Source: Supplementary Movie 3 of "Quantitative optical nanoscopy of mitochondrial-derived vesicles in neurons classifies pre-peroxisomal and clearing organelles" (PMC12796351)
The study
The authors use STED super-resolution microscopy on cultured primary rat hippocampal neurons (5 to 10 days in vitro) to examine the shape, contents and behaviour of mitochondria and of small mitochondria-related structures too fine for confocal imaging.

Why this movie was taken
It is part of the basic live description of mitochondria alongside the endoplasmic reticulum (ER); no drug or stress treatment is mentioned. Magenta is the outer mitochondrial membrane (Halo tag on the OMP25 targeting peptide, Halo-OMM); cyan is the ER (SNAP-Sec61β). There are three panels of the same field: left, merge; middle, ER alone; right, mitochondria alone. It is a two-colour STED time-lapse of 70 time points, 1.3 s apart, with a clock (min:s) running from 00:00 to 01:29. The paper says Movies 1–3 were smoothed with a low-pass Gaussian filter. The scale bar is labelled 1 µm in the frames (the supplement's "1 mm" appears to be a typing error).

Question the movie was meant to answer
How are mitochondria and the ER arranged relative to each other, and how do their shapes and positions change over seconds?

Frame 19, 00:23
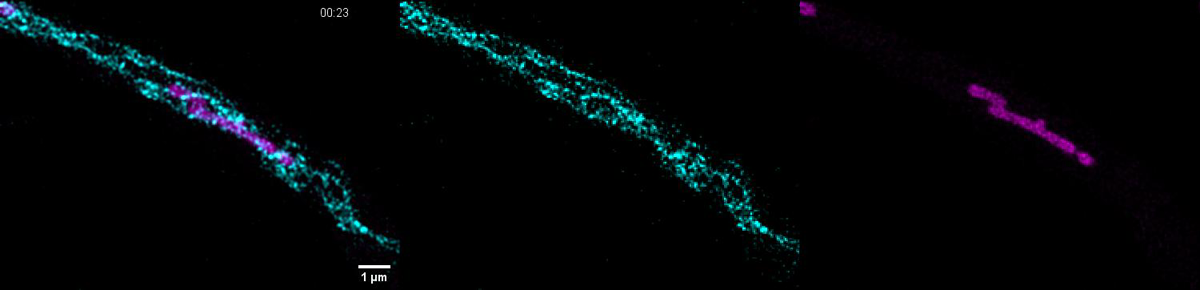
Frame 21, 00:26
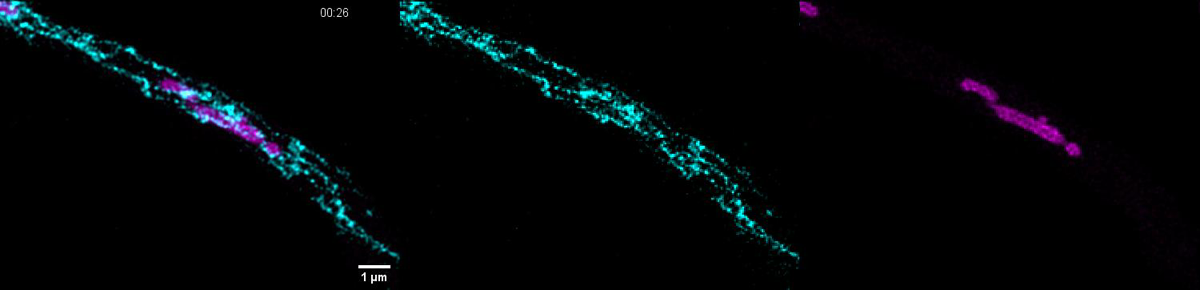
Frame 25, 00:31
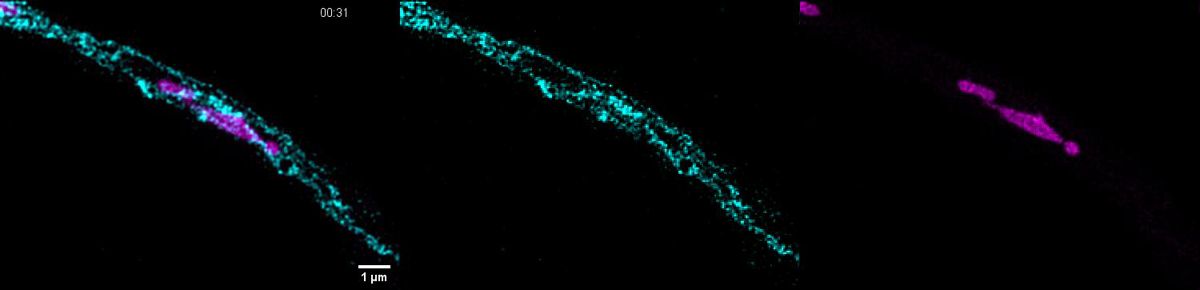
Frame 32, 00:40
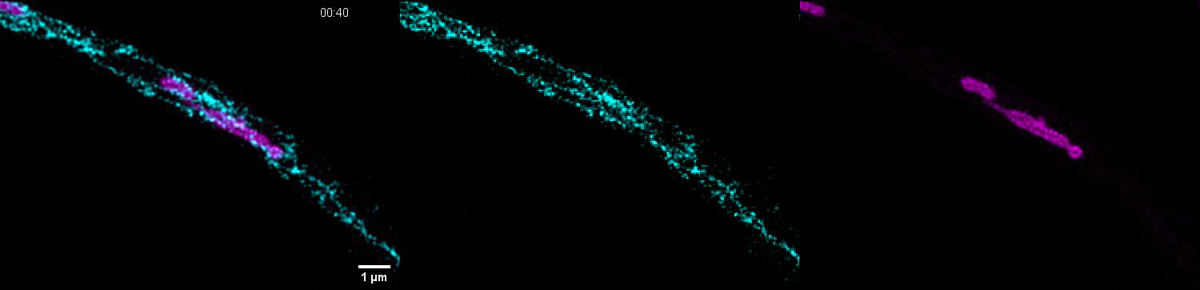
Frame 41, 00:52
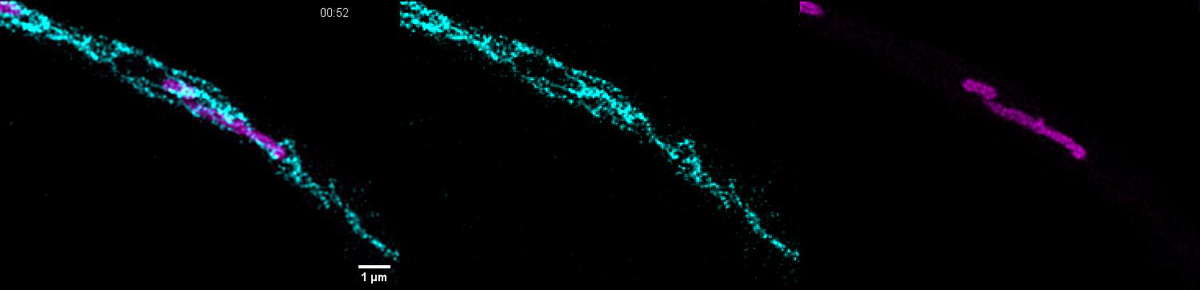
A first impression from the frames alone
A nanotunnel-like thread lengthens with the ends almost fixed, then refills. Seen: after the recoil the link thins into a thread that reaches about 0.9 µm at 00:36–00:37 while the organelle's ends barely move, as the body becomes a swollen spindle. By 00:50 the thread is absorbed into a nearly uniform rod. Known: nanotunnels and motor-drawn tubules are usually thought of as extending from a moving tip. Inference: this thread seems to form by shifting membrane and contents into the body, as in a tension- or pressure-driven pearling change, not by outward pulling. It may mean that some nanotunnels are transient deformations of a single mitochondrion and not stages of division; the published description favours two mitochondria likely undergoing fission.

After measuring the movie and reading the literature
Mitochondrial thread lengthens between near-fixed ends, then refills
In one mitochondrion of one neuron, part of the body thinned over about 12 seconds into a thread almost 1 µm long while the organelle's two ends stayed nearly the same distance apart, and about 13 seconds later the thread had filled back in with no division seen before the movie ended.

First, the limits. This is one event in one mitochondrion. The cause and the continuity of the inner compartments cannot be tested with outer membrane and ER labels, and none of the five other movies shows the whole cycle.

What the first reader saw is real. For 25 s the mitochondrion, a short arm overlapping a longer rod in a zigzag, is carried along the neurite. Between frames 20 and 21 it snaps back, about 0.38 µm at one end and 0.51 µm at the other, while the ER moves about 0.06 µm and a neighbouring mitochondrion hardly at all. The overlap opens and a faint link appears. It lengthens to 0.90 µm at frame 30 (00:37) and is gone at frame 40 (00:50); cut-offs of 50-70% all put the peak at frame 30.

The main test is what moves. While the thread gains 0.74 µm, the arm's outer tip moves 0.00, the distal tip 0.10 and the body's shoulder 0.65 µm. End-to-end distance stays within 4.45-4.65 µm, and a second method finds the contour flat too. So the ends were not pulled apart. Signal in body plus thread is nearly steady, so the thread is made from the body. The body becomes a spindle, but measurable swelling is not shown.

Some measurements go against a simple story. The body's centroid shifts 0.22 µm distally and stays there, and total signal is about 5% higher during the event. Only one spindle forms, so there is no wavelength to compare with theory.

I favour a local, reversible pearling-type redistribution (about 55%). That recoil, tension or pressure drives it is inference from one coincidence. Pulling on the body against a held tip is the main rival (about 25%). ER-driven abortive fission is open: ER on the thread is no denser than its flanks, and no division follows in the remaining 39 s. One mitochondrion or two in contact cannot be decided.

In Movie 1 a similar thinning ends in separation, so this shape does not predict one fate; Movie 6 shows a free-tipped tubule instead.

The source paper prints one still, called a nanotunnel between mitochondria likely undergoing fission, without its growth or refilling. Reversible pearling is known, as are shape cycles of axonal mitochondria, light-induced pearling and motor-driven tubules. What remains new is the measured course of one thread. Its use is cautionary: a still nanotunnel need not be a stage of division. Matrix photobleaching across the thread and lower light exposure would test the rest.

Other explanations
1. Internal pulling: the body moves or is drawn distally while its tip stays held at the arm or by ER, about 25%. For: junction fixed, centroid +0.22 µm, distal neck +0.19 µm. Against: the shift is about a third of the shoulder's 0.65 µm; the thread refills while the centroid stays displaced. The ends are not pulled apart, but force on the body between them is not excluded.
2. ER squeezing or abortive fission (the paper's view), about 10% as sole cause. For: the paper draws ER around the tunnel; ER on the thread line over the field mean rises 0.99 to 1.82. Against: before recoil that line was not at the same place on the mitochondrion, and on-thread ER is only 1.06 times its flanks. Left undecided.
3. Artefact of focus, tilt or drift, about 5%. For: total signal changes about 5%, and Methods allow bleach correction. Against: an 80% local loss beside sharp arm and bead, with gain next door.
4. Other or combined, about 5%.
SEPARATE QUESTIONS: two overlapping mitochondria instead of one, not excluded; before frame 21 a zigzag overlap hides any existing link. Light as upstream trigger, not excluded: laser-induced pearling is known (PMC11853634), though there recovery followed stopping the light and here scanning continued.

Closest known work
Nearest opened: PMC13627768 (passages), a 2026 review of mitochondrial pearling. Same: fast, reversible beading with a continuous contour, physiological, can be mechanically induced. It credits reversible physiological pearling to Landoni et al. 2026 and theory to Sturm et al. 2025, neither found or opened by me. Differs: several periodic pearls; here one spindle and one asymmetric thread. It says its evidence needs validation in neurons.
PMC4802380 (opened, passages): spontaneous shortening and re-elongation of axonal mitochondria, long ones pearl-on-string. Differs: organelle shortens, redox sensor, no thread measured.
PMC11853634 (opened, passages): light-induced reversible pearl-necklace in fibroblasts, ER at constrictions.
PMC7478960 (opened, passages): KIF5B-driven thin tubules at ER contacts, moving tip; opposite geometry.
PMC6513570 (abstract only): static nanotunnels by EM in muscle.
LEFT AS NEW: a time-resolved measurement, in one neuronal mitochondrion, of a connecting thread lengthening by retreat of one body's shoulder between near-fixed ends and then refilling.

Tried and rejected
Absolute cut-off on a geodesic path missed most of the thread length; its lengths were dropped but its end coordinates, contour length and unclipped totals are kept. The fixed-axis window clipped the distal tip in frames 16-20; those values are withdrawn. After frame 40 the neck detector jumps, so body/bead splits there are unused. Correlation p values are nominal: consecutive frames are not independent. Stage drift, saturation and repeated frames tested and rejected; defocus judged unlikely. ER recruitment tested, undecided. Matrix swelling not supported. Movie 1 ends were judged by eye, not tracked.

